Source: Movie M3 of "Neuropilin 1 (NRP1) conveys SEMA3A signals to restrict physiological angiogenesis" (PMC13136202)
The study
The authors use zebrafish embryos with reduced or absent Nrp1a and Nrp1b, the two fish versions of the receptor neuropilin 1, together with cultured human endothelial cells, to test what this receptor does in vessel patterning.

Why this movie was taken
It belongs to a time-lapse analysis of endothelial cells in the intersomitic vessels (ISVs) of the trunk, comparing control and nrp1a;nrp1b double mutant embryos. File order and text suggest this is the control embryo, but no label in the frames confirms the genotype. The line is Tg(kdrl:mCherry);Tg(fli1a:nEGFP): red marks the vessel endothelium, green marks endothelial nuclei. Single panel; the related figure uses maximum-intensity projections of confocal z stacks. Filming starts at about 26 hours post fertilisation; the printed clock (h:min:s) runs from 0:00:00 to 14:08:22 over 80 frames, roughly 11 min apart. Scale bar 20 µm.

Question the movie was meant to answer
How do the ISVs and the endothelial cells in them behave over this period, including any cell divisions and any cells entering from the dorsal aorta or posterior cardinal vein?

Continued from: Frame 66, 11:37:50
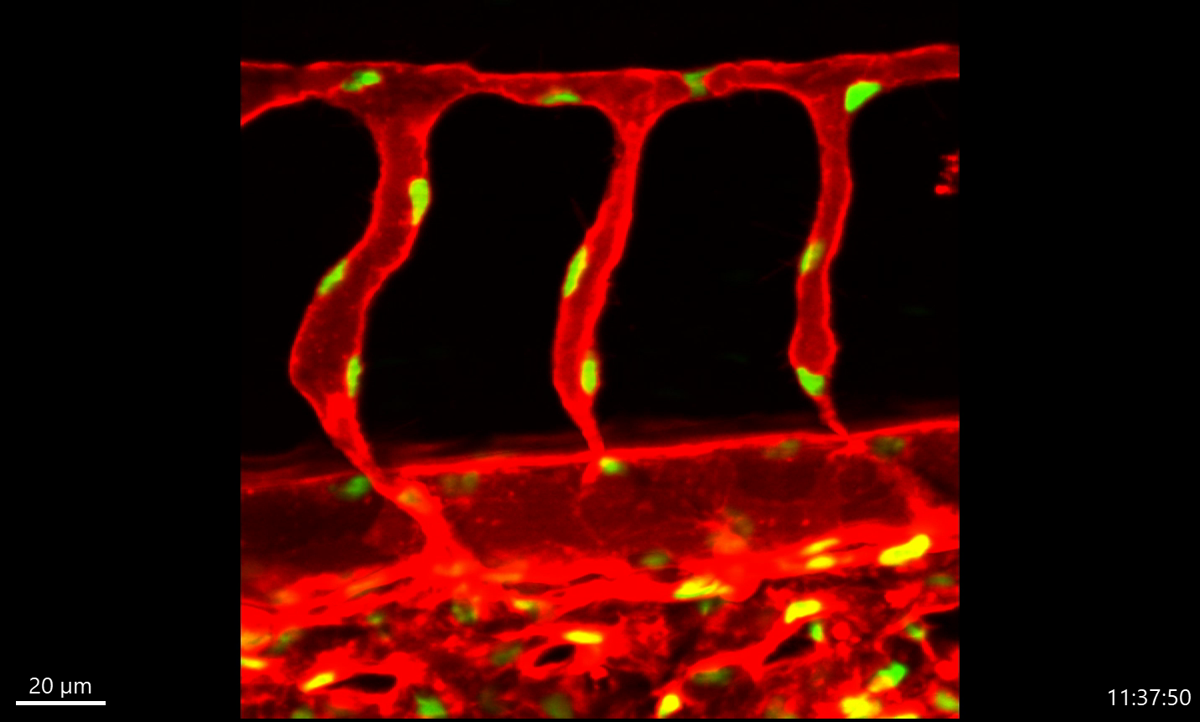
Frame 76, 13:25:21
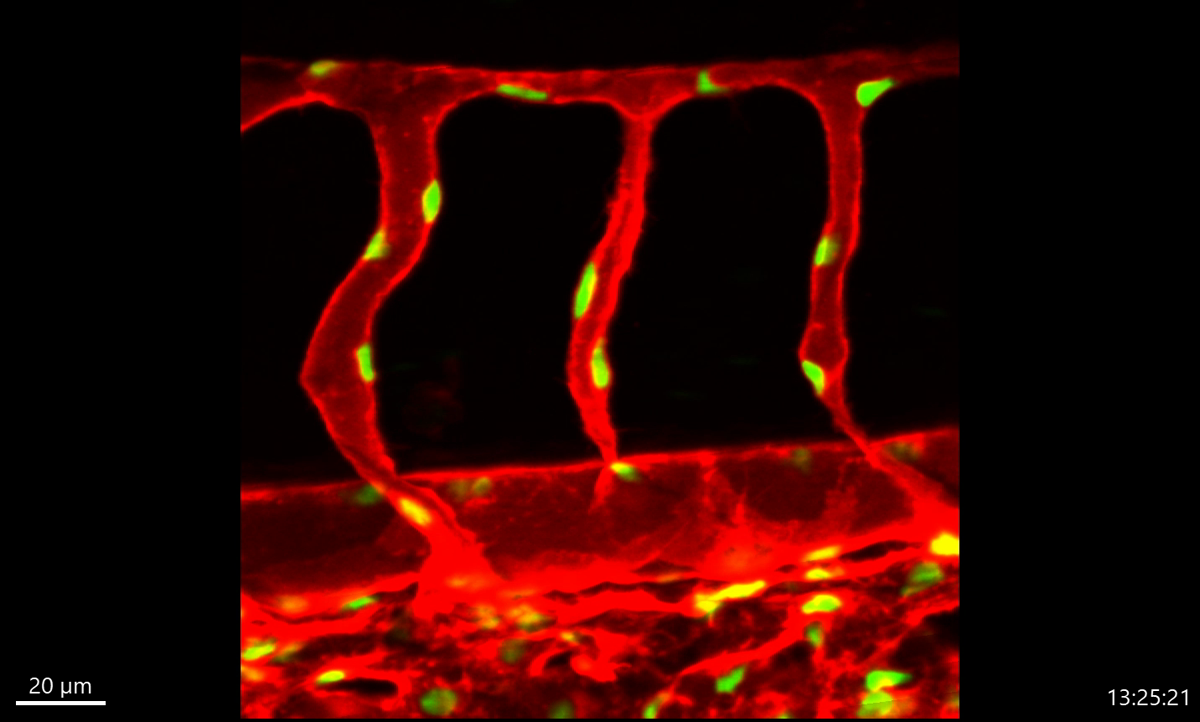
The veins are now linking to a second ISV, so two of the three appear to be gaining a venous root. The thin process aimed at the third ISV thickens, and by about 13:03 it forms one straight, continuous path with the ISV's foot. The bright node that held this foot to the aortic roof is drawn out, perhaps as the aortic link is lost, although projection could hide a remnant. A nucleus slides along the vein to the new connection's foot but does not enter it.

At the first ISV, the venous nucleus brightens inside the connector but stays there instead of climbing on, so entry into the stalk remains unproven. Parallel walls now flank a paler core beside it, probably an extending lumen. The second ISV stays rooted at the aorta. Between it and the third, another venous cell extends a spiky, unattached process; from about 13:14 its nuclear GFP dims and spreads, so it has probably entered mitosis.

The first ISV's middle nucleus climbs, and two nuclei shift along the anastomosis. Its outer wall smooths between the second and third ISVs, but the daughter nucleus still stands between two closed core ends, so the lumens there have probably not fused. No ISV cell clearly divides.

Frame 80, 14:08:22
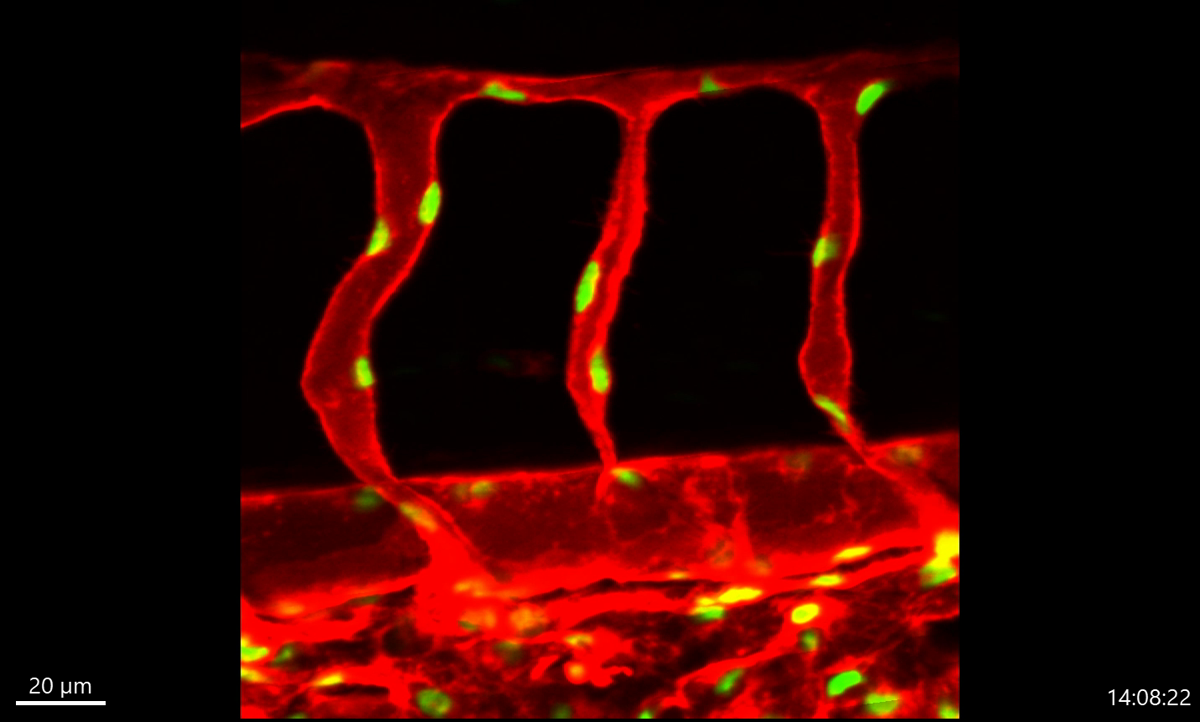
The third ISV is now remodelling its foot toward the venous connection. Its lowest endothelial cell, the former cup-shaped cap, moves about 7 µm ventrally between 13:25 and 13:46, and its nucleus stretches into a thin strip along the foot. The paler core above follows it down, so the lumen is probably lengthening as this cell rearranges; the last stretch remains narrow and may not be open. Flow or tension could drive the descent, but neither is measured here.

The venous cell between the second and third ISVs divides: its GFP was dispersed in a swollen body, and from 13:46 two separate nuclei lie there and persist to the end. Its process reaches toward the aortic roof by 13:46, then thins and fragments, perhaps because the cell is dividing.

The first ISV keeps its wide core and continuous venous root, while the venous nucleus remains in the connector, so no venous cell demonstrably enters a stalk. The second ISV stays tied to the aorta. Over the whole movie, three clear divisions, a probable one at the start and probable aortic entry supply the ISVs, while migration redistributes their cells. Venous sprouts reach two roots, but such links are often transient elsewhere (PMC6737902), so vein fate is not settled.

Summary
Endothelial cells build the ISVs by sprouting, rearranging, dividing and joining, then remodel their roots. In zebrafish, VEGF–Notch signalling selects tip cells, but this movie does not show those signals. At 0:00 the sprouts are unequal and tipped with filopodia; all three span the trunk by 3:55. The second and third join dorsally at about 3:12–3:23, and the first joins by 4:17–5:32. Leading nuclei follow late, while stalk cells climb and spread out. Three clear divisions and a probable one at the start add cells while the vessels stay continuous. From about 7:08 a paler core between mCherry walls suggests a lumen opening in the first ISV, and later in the others and the anastomosis; filopodia disappear as the walls smooth. A venous sprout appears by 7:41 and seems to join the first ISV at about 9:50–10:11. Another reaches the third ISV by about 13:03, while the second stays rooted at the aorta. Such links can be transient (PMC6737902), so venous fate is open. Flow was not recorded.

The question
The movie answers this partly. ISV growth and anastomosis are clear. Three divisions are clear: third sprout (1:04–1:25), second ISV's dorsal junction (6:15–6:25) and third ISV's lower stalk (8:02–8:56). The first sprout was probably finishing one at 0:00–0:21. A venous cell outside the ISVs divides at 13:14–13:46. Aortic entry is best supported twice in the second ISV (2:51–3:12 and 7:19–8:35); in the third (by 3:55) it is probable, since that nucleus already lay in the foot. Venous processes reach the first and third ISVs, and a venous nucleus climbs into the first connector by 11:27 but stays there to 14:08, so venous entry into a stalk is unproven. Early bright axial signal and projection limit the counts. One unlabelled embryo cannot show what Nrp1 does.

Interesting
1. The third ISV's lower daughter caps the paler core from about 9:20, then flattens and descends along the foot at 13:25–13:46. It may gate lumen opening toward the new venous root. The movement is clear; the gating is a guess. Label junctions and apical membrane, inject a tracer dye, and ablate this cell.

2. Each ISV ends up supplying about four nuclei to its stalk and dorsal vessel, by different routes: the first has four by 0:42, after its probable early division, and gains none; the second starts with one and gains two by entry and one by division; the third has two and gains two by division. The first, complete earliest, shows a core first and becomes widest (about 14 µm against 9–10 µm at the end). Early supply may therefore set the timing and calibre of opening. I am moderately sure, since early cells could be hidden and one third-ISV nucleus leaves view. Track photoconverted nuclei, and compare calibre after blocking division or stopping the heart.

3. In the anastomosis, a second-ISV daughter nucleus spans the full width between two closed core ends from about 10:33 to 14:08. Two lumen segments have probably met at this cell without fusing. The barrier is clear in projection, but a thin passage could be hidden. Image VE-cadherin and apical markers with a tracer dye, across several embryos.

